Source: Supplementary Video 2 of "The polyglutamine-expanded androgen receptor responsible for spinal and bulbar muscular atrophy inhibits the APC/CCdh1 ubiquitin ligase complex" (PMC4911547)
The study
A lengthened polyglutamine tract in AR causes this neuromuscular disease. The authors use PC12 cells, a neuron-like line that can stop dividing and grow neurites, made to express human AR with a normal (25Q) or expanded (107Q) tract. They test how each form affects neurite growth, the cell cycle and the ubiquitin ligase APC/C.

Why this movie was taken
It follows single cells expressing expanded AR (mCherry-AR107Q) with the androgen DHT (10 nM); a companion movie shows AR25Q. Red is mCherry-AR107Q. Green is Dbox-GFP, a cyclin B fragment fused to GFP that APC/C marks for destruction, so it is low when APC/C is active and builds up when it is not. Grey is transmitted light (DIC), showing cell shape. Single panel, 20x objective, one image every 10 min; printed clock from 0 to 41 h 30 min. When DHT was added relative to clock zero is not stated for this clip. No scale bar.

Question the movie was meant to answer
How does the Dbox-GFP signal vary over time in individual AR107Q cells, and how does it relate, if at all, to cell shape, neurites and division?

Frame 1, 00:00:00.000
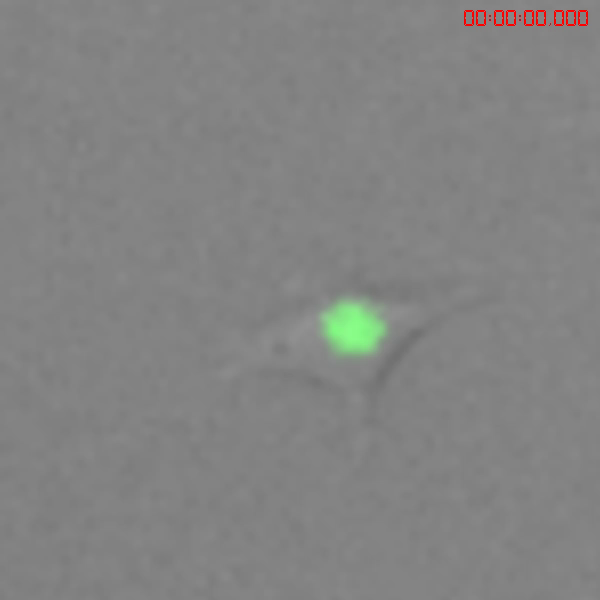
A single PC12 cell is lying spread on the dish in interphase, with Dbox-GFP already accumulated, so APC/C is probably not destroying much of the reporter now. In cycling cells generally, APC/C works with Cdc20 to degrade cyclin B at anaphase, then with Cdh1 to keep it low through G1. It is switched off around S-phase entry, letting its substrates build up until the next mitosis. Cells that leave the cycle to differentiate, including neurons, usually keep APC/C-Cdh1 active. AR normally waits in the cytoplasm, and DHT drives it into the nucleus to regulate genes; the experiment asks whether AR with 107 glutamines alters APC/C control and, with it, neurite growth and division.

The cell is flat and angular, drawn out into several tapering extensions rather than rounded for mitosis; whether these are true neurites or just spread corners is unclear. Dbox-GFP fills a compact central body, most likely the nucleus, with little visible in the surrounding cytoplasm. That would fit S or G2, but one level cannot separate weak degradation from strong expression, so its changes will matter more. No mCherry-AR107Q is evident, meaning it is scarce, diffuse below the display threshold, or masked by the bright GFP.

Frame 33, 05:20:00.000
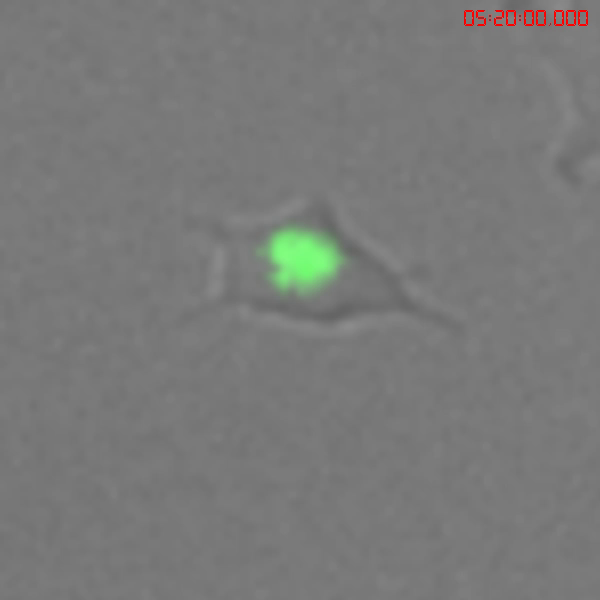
The cell stays in interphase and keeps building up Dbox-GFP, so synthesis is probably outpacing APC/C-driven destruction. The reporter first dips to a little over half its starting level at 10 to 20 min, largely recovers within the hour, then climbs unevenly to about one and a half times the starting level by 5 h 20 min. The initial dip coincides with a change in DIC focus, so it is weak evidence for degradation. The gradual rise, with no abrupt loss, fits S or G2 with APC/C-Cdh1 largely off, though increasing reporter expression could look the same.

Meanwhile the cell remodels its edge. It puts out many short spikes around its margin, then by 3 h 30 min draws out one longer tapering process that is still there at 5 h 20 min, while several of the others have retracted. Such turnover is typical of actin-driven probing and crawling, so most of these are not stable neurites; whether the longer one becomes a neurite is open. The cell neither rounds nor divides, and mCherry-AR107Q remains undetectable.

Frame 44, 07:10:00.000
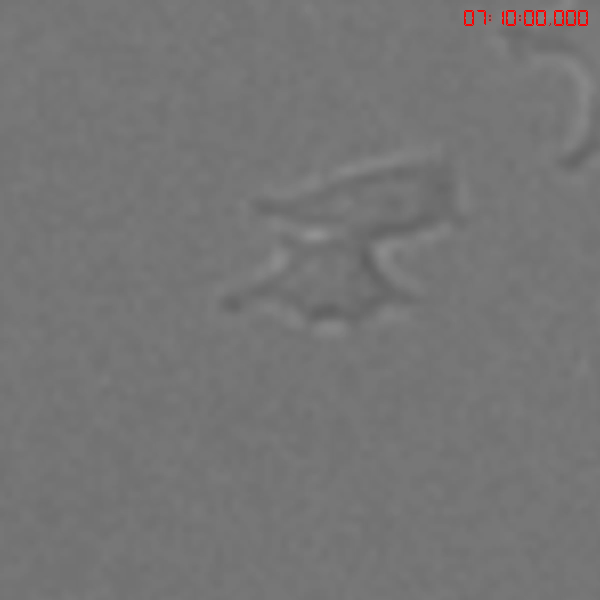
The cell goes through mitosis, and its APC/C switches on abruptly. It keeps Dbox-GFP high while spread at 6 h, then pulls in its processes and is round within ten minutes. At 6 h 20 min the reporter is at its brightest and fills more of the cell, probably because the nuclear envelope has broken down. By 6 h 30 min the cell is slightly elongated and about three-quarters of the signal is gone; by 6 h 40 min none is detectable. Division alone would only share out the reporter, so this loss points to destruction, presumably by APC/C-Cdc20 once the spindle checkpoint is satisfied. It also supports reading the earlier rise as S/G2.

Cytokinesis follows in the same ten minutes: at 6 h 40 min two daughter bodies have pulled well apart and are joined only by a stretched bridge. They then draw back together, lying side by side at 6 h 50 min, and by 7 h 10 min both have flattened and extended short points. They remain without Dbox-GFP, as expected if Cdh1 takes over in G1. With GFP gone, mCherry-AR107Q is still undetectable, so masking no longer explains its absence, and this division may reflect low AR107Q.

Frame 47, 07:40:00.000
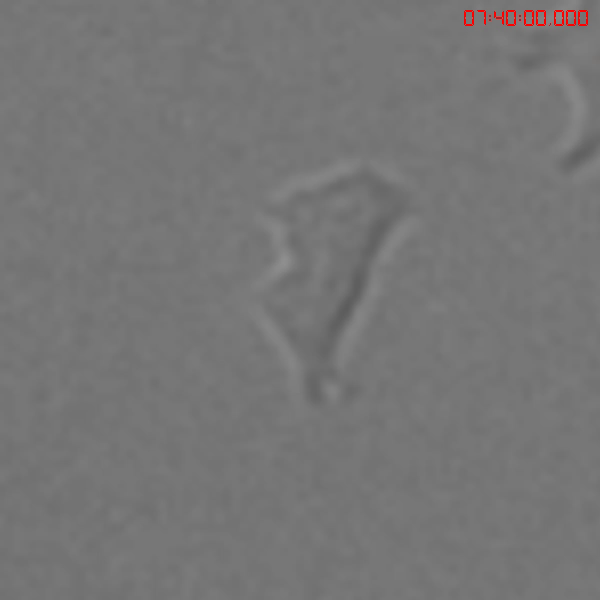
The daughters keep APC/C substrates low while they finish spreading and close up against each other. Dbox-GFP stays undetectable in both, about an hour after its abrupt loss, which fits continued destruction in early G1, presumably by APC/C-Cdh1, although slow resynthesis would also keep it low this soon.

The daughter farther from the neighbouring cell withdraws its side points and, from 7 h 20 min, extends a tapering tip away from its sister, ending in a small knob by 7 h 40 min. This is probably actin-driven respreading rather than a committed neurite.

The contact between the sisters broadens, until only a notch on one flank marks the boundary and the other flank runs smoothly across both. They may simply be adhering or overlapping, but if the midbody bridge had not been cut, the furrow could be regressing toward one binucleate cell. DIC alone cannot decide; whether they separate later will. mCherry-AR107Q is still not visible, so none of this can yet be tied to the receptor.

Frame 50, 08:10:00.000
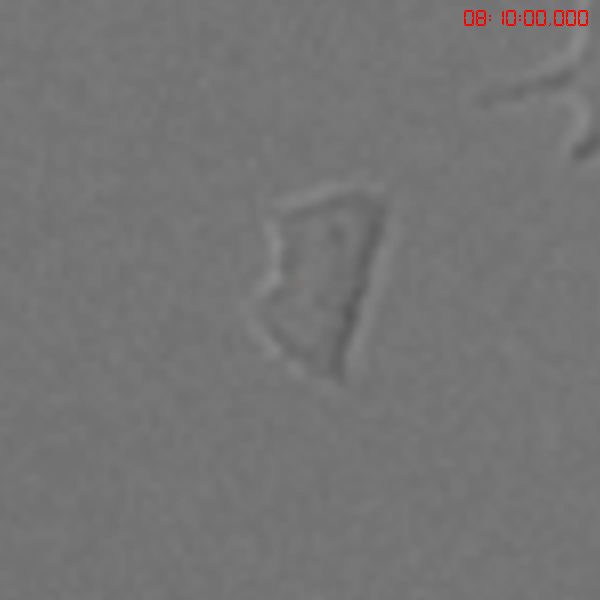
The sisters stay in a low-APC/C-substrate state and pull in rather than spread further. Dbox-GFP remains undetectable about 100 minutes after its loss, still consistent with early G1. The knobbed tip blunts, re-forms as a short point by 8 h and is largely withdrawn by 8 h 10 min, while a side nub at 7 h 50 min lasts only one frame. This supports transient actin-driven probing over a neurite. The pair now shares one compact outline with a shallower flank notch and no visible boundary across it, so tight adhesion, overlap and furrow regression all remain possible.

The neighbouring cell shows mCherry-AR107Q in the part of its body that enters view at 7 h 50 min and 8 h. The receptor is therefore detectable here, which strengthens the view that the sisters carry little of it. By 8 h 10 min this neighbour has drawn short knobs out into one thin process toward them. AR107Q evidently does not prevent extension, but whether it persists as a neurite is unknown.

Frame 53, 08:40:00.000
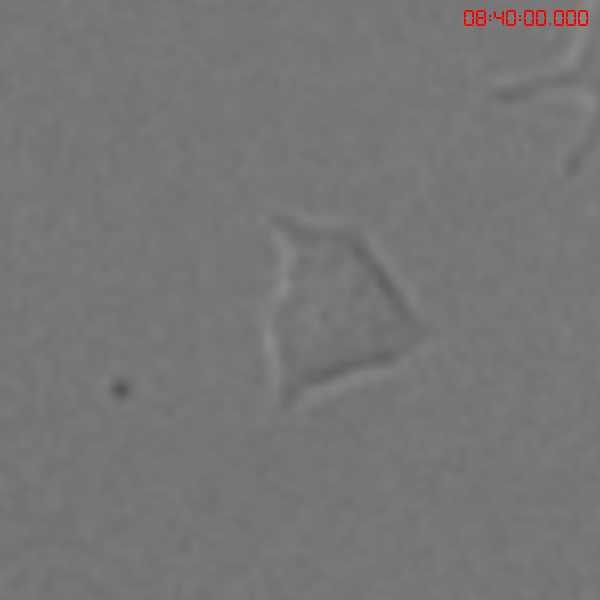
The sisters resume spreading as a single sheet, still in the low-APC/C-substrate state. Dbox-GFP stays undetectable a little over two hours after its loss, as expected for early G1. From 8 h 20 min the joined body flattens and pushes out points at several corners. These are most drawn out at 8 h 30 min and partly retracted ten minutes later, so they again look like actin-driven probing rather than neurites. The flank notch deepens at 8 h 30 min, then nearly smooths away by 8 h 40 min. This leans a little toward fusion by furrow regression, but two tightly adhering or overlapping cells could still look this way.

A few faint mCherry specks now appear near the middle of the pair, with weaker hints at 8 h 10 and 8 h 30 min. AR107Q may be accumulating or clustering just above detection, though background or autofluorescent lysosomes could explain so weak a signal. The neighbour's process has lasted 30 minutes without clearly lengthening, which makes it steadier than the sisters' points.

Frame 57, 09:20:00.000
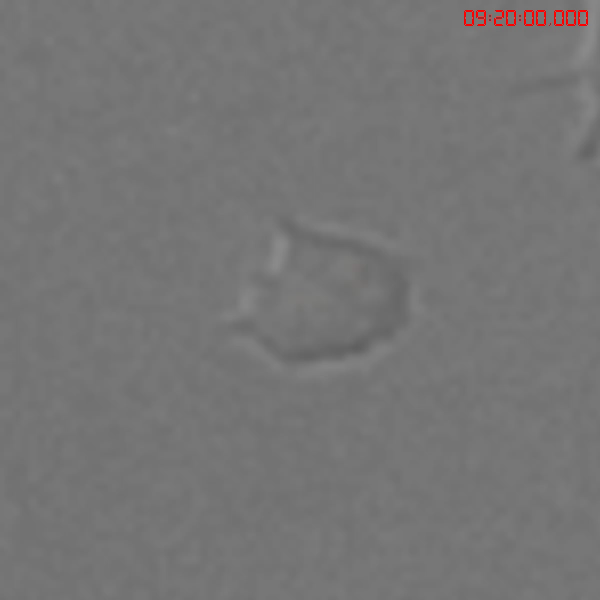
The sisters now show mCherry-AR107Q more convincingly, which strengthens the case that they carry a little of the receptor. It forms a small irregular patch plus fainter specks at 9 h and 9 h 10 min, but almost none is visible at 9 h 20 min. That is probably too fast for synthesis and degradation, so a cluster moving through focus near the detection limit is more likely. Expanded AR is known to form androgen-dependent inclusions, but these spots cannot be called aggregates or placed in a nucleus here, and autofluorescent lysosomes remain possible.

Dbox-GFP has not clearly recovered nearly three hours after its loss, still consistent with G1; a barely visible haze at 9 h 20 min is too weak to count.

The joined body holds its three-cornered shape until 9 h, then rounds off two corners and extends a short new point by 9 h 10 min. The old flank notch has smoothed away by 8 h 50 min, and the pair remodels as one unit, which fits fusion or tight adhesion. The neighbour's process has lasted over an hour but is not elongating.

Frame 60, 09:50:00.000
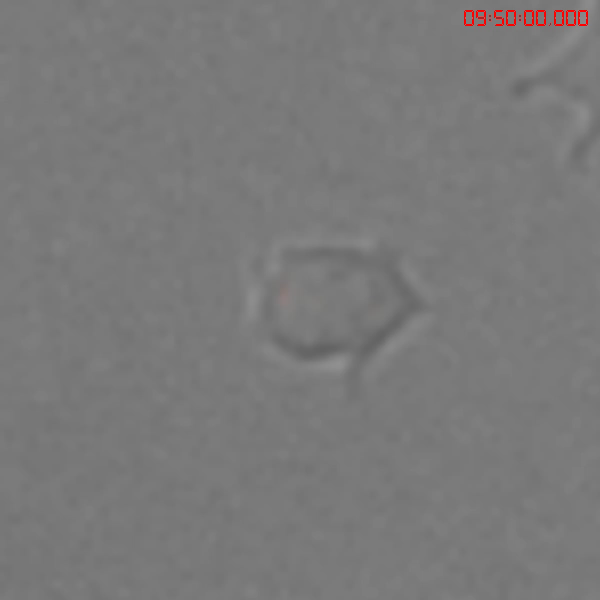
The sisters swap the direction of their protrusions while still in the low-APC/C-substrate state. By 9 h 30 min they have withdrawn the points on the side away from the neighbour and briefly become smooth-edged. By 9 h 40 min the opposite end has tapered and sent out a thin process. Ten minutes later this is only a short tip, and a new spike has grown from the flank. Such fast turnover again suggests actin-driven probing, perhaps a shift in polarity, not a neurite. The pair stays under one outline and is more compact at 9 h 50 min, with no new evidence on fusion versus adhesion.

An mCherry spot now persists for three frames, drifting toward the margin away from the neighbour. This favours a discrete body over noise, possibly a small cytoplasmic AR107Q cluster, though a lysosome is possible. Dbox-GFP remains undetectable over three hours after its loss, fitting G1.

The neighbour's process now ends in a knob and broadens at its base by 9 h 50 min, so it is remodelling more than lengthening.

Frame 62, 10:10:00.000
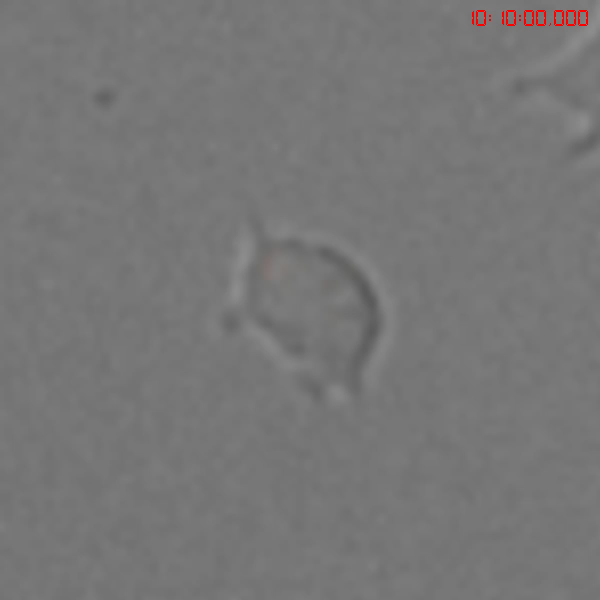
The joined sisters re-polarise again, stretching along a new axis while APC/C substrates stay low. By 10 h the flank spike has thickened into a short stalk, the tip facing the neighbour has flattened to a corner, and a thin process has grown from the far corner. Ten minutes later the body has lengthened between these two sites: the stalk has merged into a broad end with a short forked edge, the far process is shorter, and a small knob has appeared on the side away from the neighbour. The body probably flowed into the stalk, as in crawling or spreading, rather than leaving a slender neurite. Moving as one body again fits fusion or tight adhesion.

mCherry-AR107Q resolves into two or three spots at 10 h, then mainly one faint patch near the far corner. Several small bodies moving through focus could explain this; lysosomes remain possible. Dbox-GFP is still undetectable about 3 h 40 min after its loss, consistent with G1. The neighbour keeps its knobbed process without lengthening it.

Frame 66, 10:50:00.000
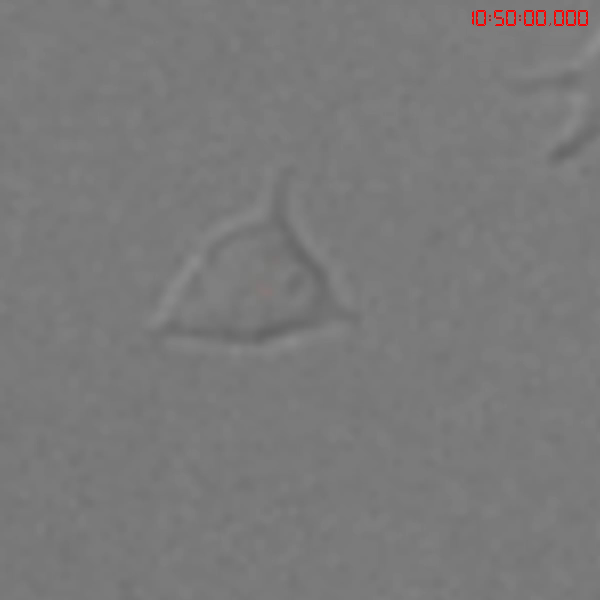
The joined sisters spread from a stretched body into a flat three-cornered one, with APC/C substrates still low. By 10 h 20 min the forked edge has pulled in, and the small side knob has given way to a broad corner, which then extends. The corner that bore the thin process shortens to a nub, then tapers from 10 h 30 min into a blunt-tipped extension that persists at 10 h 50 min, slightly shorter and more sharply set off from the body. Twenty minutes of persistence makes it a better neurite candidate than earlier points, but not yet a stable one. No boundary crosses the body, so fusion and tight adhesion remain unresolved.

mCherry-AR107Q now appears as separate spots on opposite sides of the body through 10 h 40 min, then mainly one faint central spot. This favours several small mobile bodies over one cluster. One overlaps a dark DIC structure at 10 h 40 min, so a vesicle or lysosome remains plausible. Dbox-GFP stays undetectable about 4 h 20 min after its loss, consistent with G1. The neighbour's process persists but has lost its knob.

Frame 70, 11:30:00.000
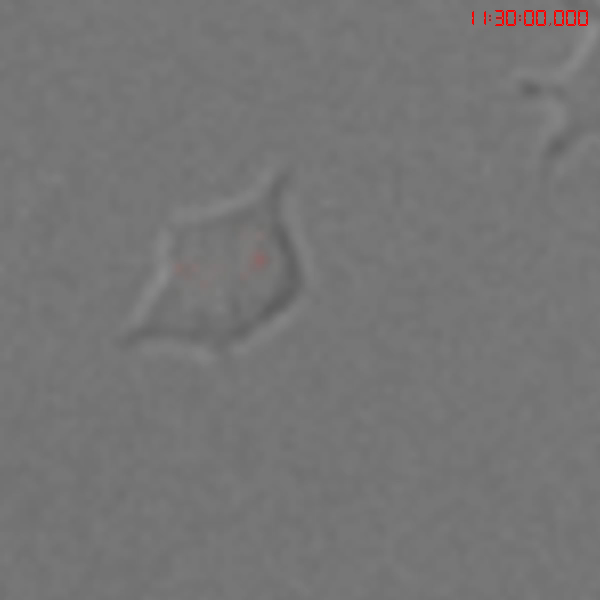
The joined sisters keep APC/C substrates low while turning over most of their corners. By 11:10 they have withdrawn the corner on one side and stretched the opposite one. By 11:20 they have pushed a new corner out of the formerly sloping flank and drawn a short point from the base, so the body is four- or five-sided. The blunt-tipped extension has now lasted about an hour, outliving the earlier points, but it stays short and its base widens into the body. That looks more like a stable adhesion site under tension than a growing neurite.

mCherry-AR107Q is clearer, first as an elongated patch at the margin at 11 h, then as two groups of spots on opposite sides by 11:20. At 11:30 one compact spot dominates. The recurring pairing might reflect one cluster beside each sister nucleus, but no nuclei or boundary can be resolved, and lysosomes remain possible.

Dbox-GFP has not clearly returned five hours after its loss, consistent with continuing G1. The neighbour's process has regained its knob without lengthening.

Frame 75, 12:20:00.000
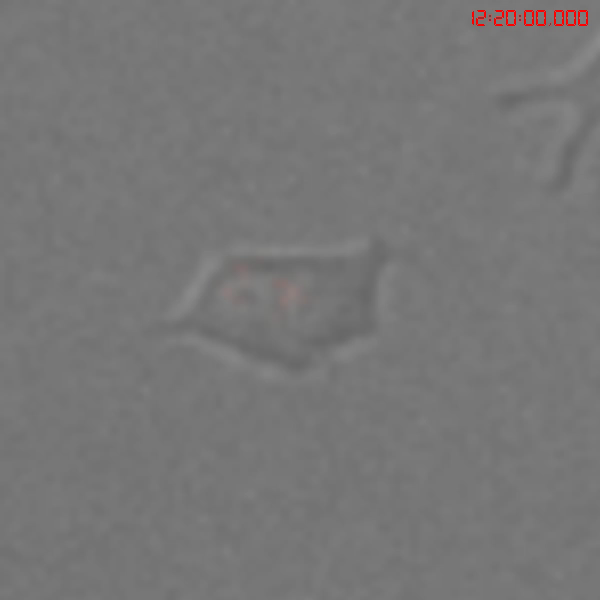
The joined sisters switch from turning over corners in place to crawling as a polarised body, while APC/C substrates stay low. By 11:50 they withdraw the taper facing the neighbour and round up; by 12:00 they form a broad, spiky front opposite a thin tail. The front then spreads into a flat edge by 12:20 as the tail shortens and follows. This suggests actin-driven protrusion with rear contraction, making the tail more likely a trailing attachment than a growing neurite.

At 11:50 a faint line crosses the body, with mCherry on either side. This slightly favours two adhering cells over fusion, but it does not persist and could be a fold. mCherry-AR107Q later forms more numerous spots, mostly in the rear half, perhaps perinuclear clusters or lysosomes; crowding and focus could exaggerate the increase.

Dbox-GFP remains undetectable nearly six hours after its loss, consistent with G1. The neighbour, previously static, now extends two clearer branches.

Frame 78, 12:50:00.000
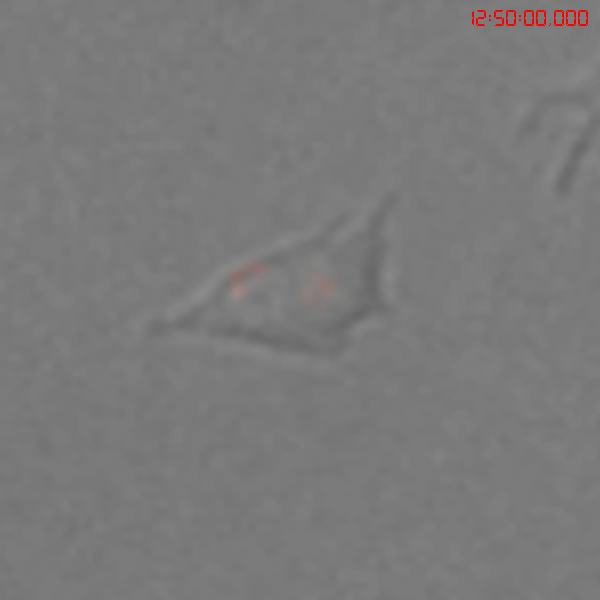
The joined sisters stop advancing as one body and stretch instead, still with APC/C substrates low. The tail tip stays anchored while the taper behind the body lengthens, so contraction probably no longer releases the rear. At the front, the broad edge caves in between short corner spikes at 12:30 and smooths by 12:40. By 12:50 the corner toward the neighbour has grown a pointed process, with a smaller spike beside it. Ten minutes is too brief to call either a neurite.

mCherry-AR107Q now holds two separate groups through the last three frames, which makes random noise unlikely. The rear group lies along one side of a rounded area with a dark centre, possibly a nucleus with its nucleolus. The fluorescence appears shifted slightly to that same side of the DIC image, as it was over the rounded mitotic cell, so the receptor may actually lie inside that nucleus; perinuclear clusters or lysosomes remain possible. Two groups modestly favour two nuclei, but do not separate fusion from adhesion.

Dbox-GFP remains undetectable about 6 h 20 min after its loss, consistent with G1. The neighbour keeps both branches, one slightly withdrawn and bent at its tip.

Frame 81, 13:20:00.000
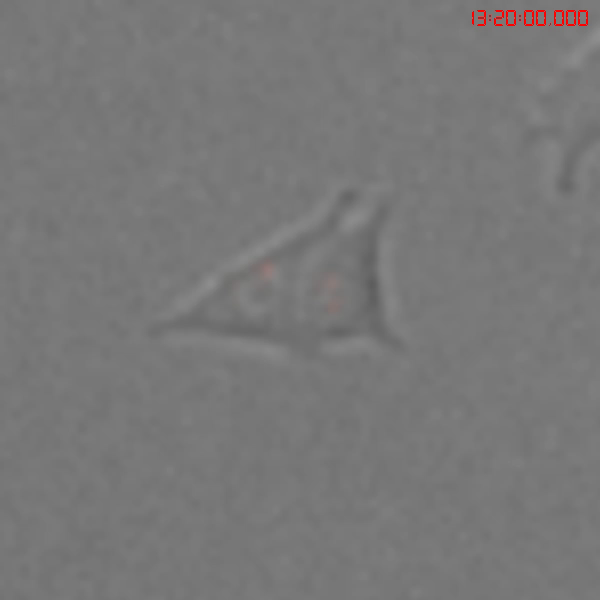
The joined sisters hold their stretched, anchored shape and probe from the corners, with APC/C substrates still low. The tail tip barely moves. By 13:00 the body shoots out a long, thin spike from its underside. This is nearly gone ten minutes later, so it is probably a filopodium or a brief retraction fibre rather than a neurite. On the side facing the neighbour, the smaller spike lengthens to match the larger and has a knobbed tip by 13:20, while the larger shortens slightly. The remaining front corner sharpens outward, probably increasing tension across the body.

At 13:20 a curved line separates two rounded areas. The one nearer the tail still has a dark centre, and each has its own mCherry-AR107Q spots. That strengthens the case for two nuclei, but the arc could be a cell border or a nuclear edge, so adhesion and fusion both remain possible. The front spots now overlie their rounded area, so a nuclear position cannot be excluded.

Dbox-GFP remains undetectable nearly seven hours after its loss, consistent with G1.

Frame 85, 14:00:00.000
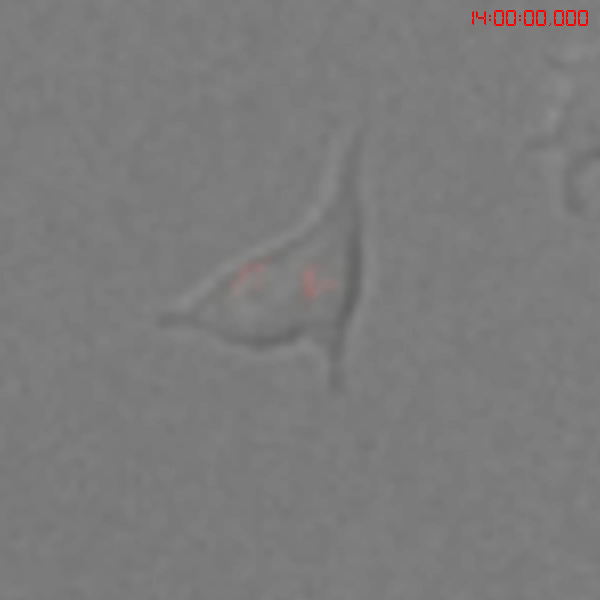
The joined sisters put their outgrowth into two opposite ends of the former front while APC/C substrates stay low. At 13:30 the underside caves in beside a short-lived spike. From 13:40 the two points facing the neighbour resolve into one dominant process, which lengthens through 13:50 and tapers well beyond the body by 14:00. The opposite front corner then draws out too, as the tail stays anchored with a shorter, blunter tip. Half an hour of progressive extension makes the neighbour-facing process the strongest neurite candidate so far, but edge tension and retraction between adhesions could produce the same taper.

mCherry-AR107Q keeps its two groups, both stronger at 13:40, faint at 13:50 and clear again at 14:00. Such rapid, shared changes suggest focus rather than receptor turnover. The dividing arc persists to 13:30, then is lost, so fusion and adhesion remain unresolved.

Dbox-GFP is still undetectable about 7.5 hours after its loss, consistent with prolonged G1 or, possibly, cell-cycle exit.

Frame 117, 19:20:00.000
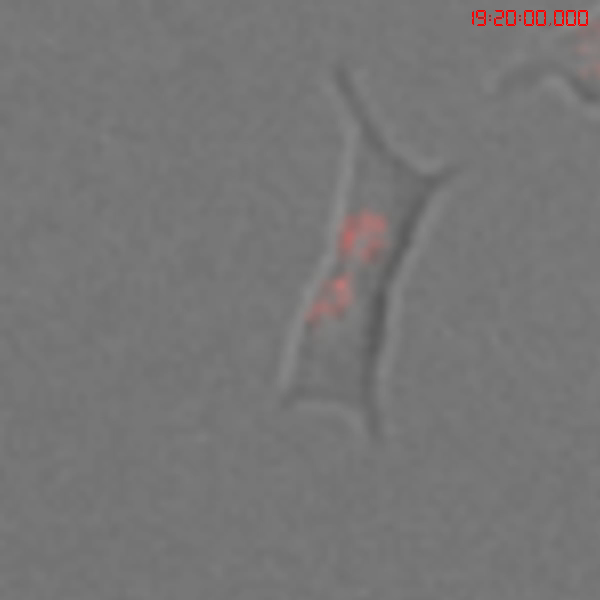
The joined sisters settle into a stretched, four-cornered body and accumulate mCherry-AR107Q while APC/C substrates stay low. Despite frame-to-frame dips shared by both groups, the receptor rises about fivefold in total, from faint spots to two mottled, roughly nucleus-sized patches, clear at 18:50 and 19:20. This weakens my lysosome reading and favours AR107Q in or around two nuclei, as expected with DHT, though neither nuclear location nor aggregation is proven.

From 14:30 to 14:50 a cleft opens between the patches on one side of the body, and by 16:10 to 16:50 a narrow slit does so on the other. Although the outline is smooth by 17:10, indentations at two places between the patches favour two tightly adhering cells over one binucleate cell.

The old tail is gone by 14:20. The leading process lasts over five hours without sustained growth, so it looks more like an anchored corner than an elongating neurite. Dbox-GFP remains undetectable in the pair nearly 13 hours after its loss, fitting a long G1 or cell-cycle exit.

The neighbour touches the pair with a long process until 17:50, and its body shows Dbox-GFP together with AR107Q. From 18:40 a rounded AR107Q-bright cell appears there, without clear GFP once more of it is in view, and a flat one is back by 19:20; division is possible but lies outside the view.

